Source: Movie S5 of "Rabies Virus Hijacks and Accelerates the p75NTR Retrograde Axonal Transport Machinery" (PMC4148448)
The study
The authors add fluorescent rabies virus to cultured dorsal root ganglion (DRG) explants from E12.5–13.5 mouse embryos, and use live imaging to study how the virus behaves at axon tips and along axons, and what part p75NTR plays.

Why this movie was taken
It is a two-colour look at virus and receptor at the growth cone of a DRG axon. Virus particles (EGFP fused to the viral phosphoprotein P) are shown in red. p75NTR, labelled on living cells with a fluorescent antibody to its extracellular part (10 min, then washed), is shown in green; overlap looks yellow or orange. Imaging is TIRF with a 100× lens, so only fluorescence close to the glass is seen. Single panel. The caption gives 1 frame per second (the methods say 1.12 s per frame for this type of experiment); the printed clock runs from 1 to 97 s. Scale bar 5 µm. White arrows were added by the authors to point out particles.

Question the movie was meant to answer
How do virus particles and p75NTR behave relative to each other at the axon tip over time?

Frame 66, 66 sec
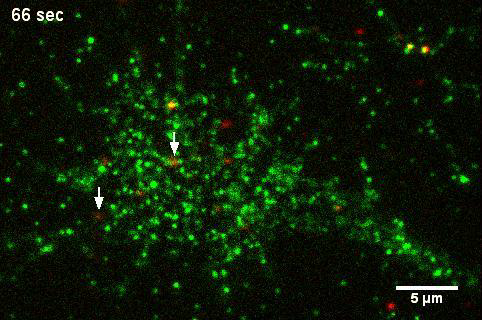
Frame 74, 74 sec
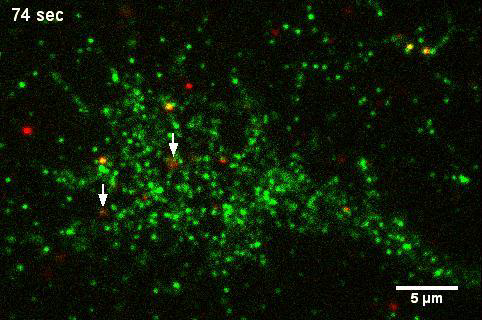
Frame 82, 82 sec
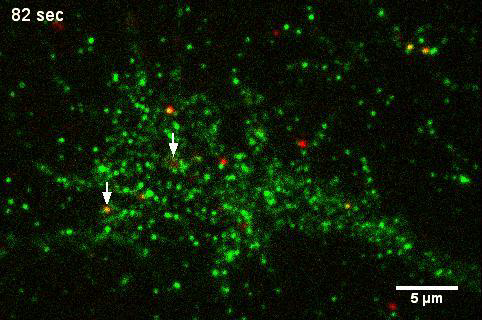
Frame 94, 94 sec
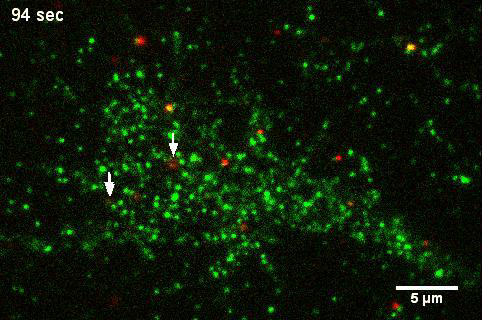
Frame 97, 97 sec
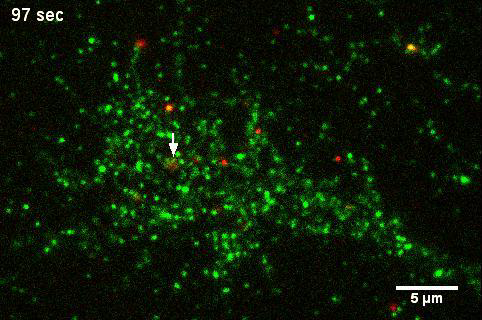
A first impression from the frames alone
The virus said to land on a filopodium at 92 s may have been creeping inward along it, dim, since about 70 s. The notes describe a virus landing at 92 s. The contact sheets show a dim, diffuse virus signal in the same strip at about 69-75, 77, 80, 83, 86, 88 and 91 s. It lies a little closer to the growth cone each time and appears to lead to the bright particle of 94-97 s. By eye the path is roughly 3 µm in about 25 s, or about 0.1 µm per second. A receptor-bearing line is visible along the strip at about 75-77 s and 97 s. Inference: one virus may ride inward on a filopodium raised above the glass, then brighten as it enters the TIRF layer near the base. Actin-driven virus surfing is known for other viruses. Here it would be an early delivery step that may not need p75NTR, since no clear receptor accompanies the dim signal.

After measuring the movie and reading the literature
Rabies virus rides a nerve-tip filopodium inward
One rabies virus that seems to land suddenly beside a sensory growth cone had already crept inward along a thin cell finger for about 25 seconds, dim and out of focus, at roughly 0.1 µm per second, before it abruptly brightened; most other arrivals in the movie showed no such approach.

A virus that lights up beside a growth cone looks as if it has just landed from the medium. In this movie one such virus had a history; the cause of its movement is untested, because no movie here labels or blocks actin or removes p75NTR.

The bright particle of frames 92-97 ends an unbroken faint track that enters at the top of the image around frame 65. It moves inward at 0.115±0.004 µm per frame over frames 72-91, about 0.10 µm/s. The dim track predicts where the bright particle appears to about 1 px, and the particle goes on at a similar speed. No random off-cell path came near this signal, and stationary spots moved only about a pixel. The track follows a receptor-bearing filopodium visible from the first frames.

The spot is broad and weak before frame 92, then narrow and at least twice as bright, within one frame. I infer that the filopodium was raised above the glass and dropped into the TIRF layer.

How general is this? Of 7 bright arrivals in the movie, this is the only clear case; one more is weak, four showed no dim approach and one could not be read. One particle in Movie S3 creeps in faintly and brightens, but not clearly on a filopodium. NGF in Movie S4 also moves inward, so such movement is probably not special to virus.

The speed is close to retrograde flow measured in DRG growth cones, 0.08 µm/s, so surfing on that flow is favoured. Against a simple version, the speed nearly doubles along the path. Shortening of the filopodium is the main rival. Receptor signal distal to the virus remains above control lines in frames 86-97, which speaks against it, but one stretch fell from 22.5 to 3.7, which speaks for it.

The suggestion that this step needs no p75NTR is not supported: the receptor would be dim above the TIRF layer too, and after frame 92 there is somewhat more green at the virus than place or bleed-through predicts.

The paper describes directed paths toward the growth-cone centre and plots six, one at the base of another filopodium, but not this virus; its model figure shows no filopodial step. Rabies surfing and retraction on filopodia are published in Vero cells. What remains new is a single clear case on a neuronal growth cone, and the point that a TIRF landing can be a slow arrival. Widefield imaging of raised filopodia with actin labelled, with and without a myosin II inhibitor, would decide it.

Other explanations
1. Filopodium shortening with the virus near its tip: about 0.2. For: distal green is weaker than on or proximal to the virus (4.6-7.9 against 12-19) and falls late; at frame 97 the clear green line runs only from the virus inward; retraction is a reported second mode for rabies in Vero cells. Against: distal green stays above control lines in frames 86-97. Not excluded.

2. Separate diffusing viruses seen by chance: under 0.02; refuted by kymograph and null.

3. Particle floating in medium flow, or drift: about 0.03; stationary spots stay put and the path follows the filopodium.

4. A different dim object: about 0.03; position and speed are continuous.

5. Virus already internalised and moved by a motor: about 0.05; the speed fits retrograde flow better (inference). Not tested.

6. p75NTR-independent delivery (first reader): not testable. On-virus green in frames 72-91 was 30.6 against 25.3±4.8 at the same places earlier (fraction of controls as high 0.11); in frames 92-97, 36.9 against 20.1±6.7 (0.05); bleed from red spots about 2. In frames 80-91 on-virus green was low (13-28), but a receptor above the TIRF layer would be dim too. After frame 92 there is weak evidence for p75NTR.

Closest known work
PMC4493577 (opened) is nearest: rabies vaccine strain SRV9 on Vero cells, surfing along filopodia to the cell body, and filopodium retraction as a second mode. Left as new: a neuronal growth cone, and the dim-to-bright arrival in TIRF, each from one clear virus.

PMC2518865 (opened): HPV-16 on HeLa filopodia, actin retrograde flow, 2.2±0.8 µm/min, stopped by blebbistatin; notes that protrusions are often too far from the glass for TIRF. Same mechanism and imaging limit; other virus and cell, about 3 times slower.

PMC4785137 (opened): review of surfing, including VSV.

PMC4713067 (opened): DRG growth-cone flow, no virus.

PMC4963122 (opened at search words): rabies-G VSV uptake at DRG neurites; no filopodial transport in the passages returned.

PMC3281045 (opened): growth-cone actin flow, no virus.

PMC10704452, PMC8812851 (search results only): HSV.

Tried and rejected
The first random-path null was contaminated by long-lived bright viruses (max 19.96 against focal 18.8) and replaced by an off-cell one. The spot at frames 75-76 was rejected from the track. A wide-window S3 tracker jumped between objects and was replaced by a gated one. Frames 1-13 of the second S5 virus jump in x and are weak support. p75NTR co-movement was inconclusive. Tip retraction was made less likely, not excluded. A wider claim, that TIRF landings are commonly filopodial arrivals, was rejected: 4 of 7 had no dim approach. Searches for rabies on neuronal filopodia gave only the Vero paper as directly relevant.

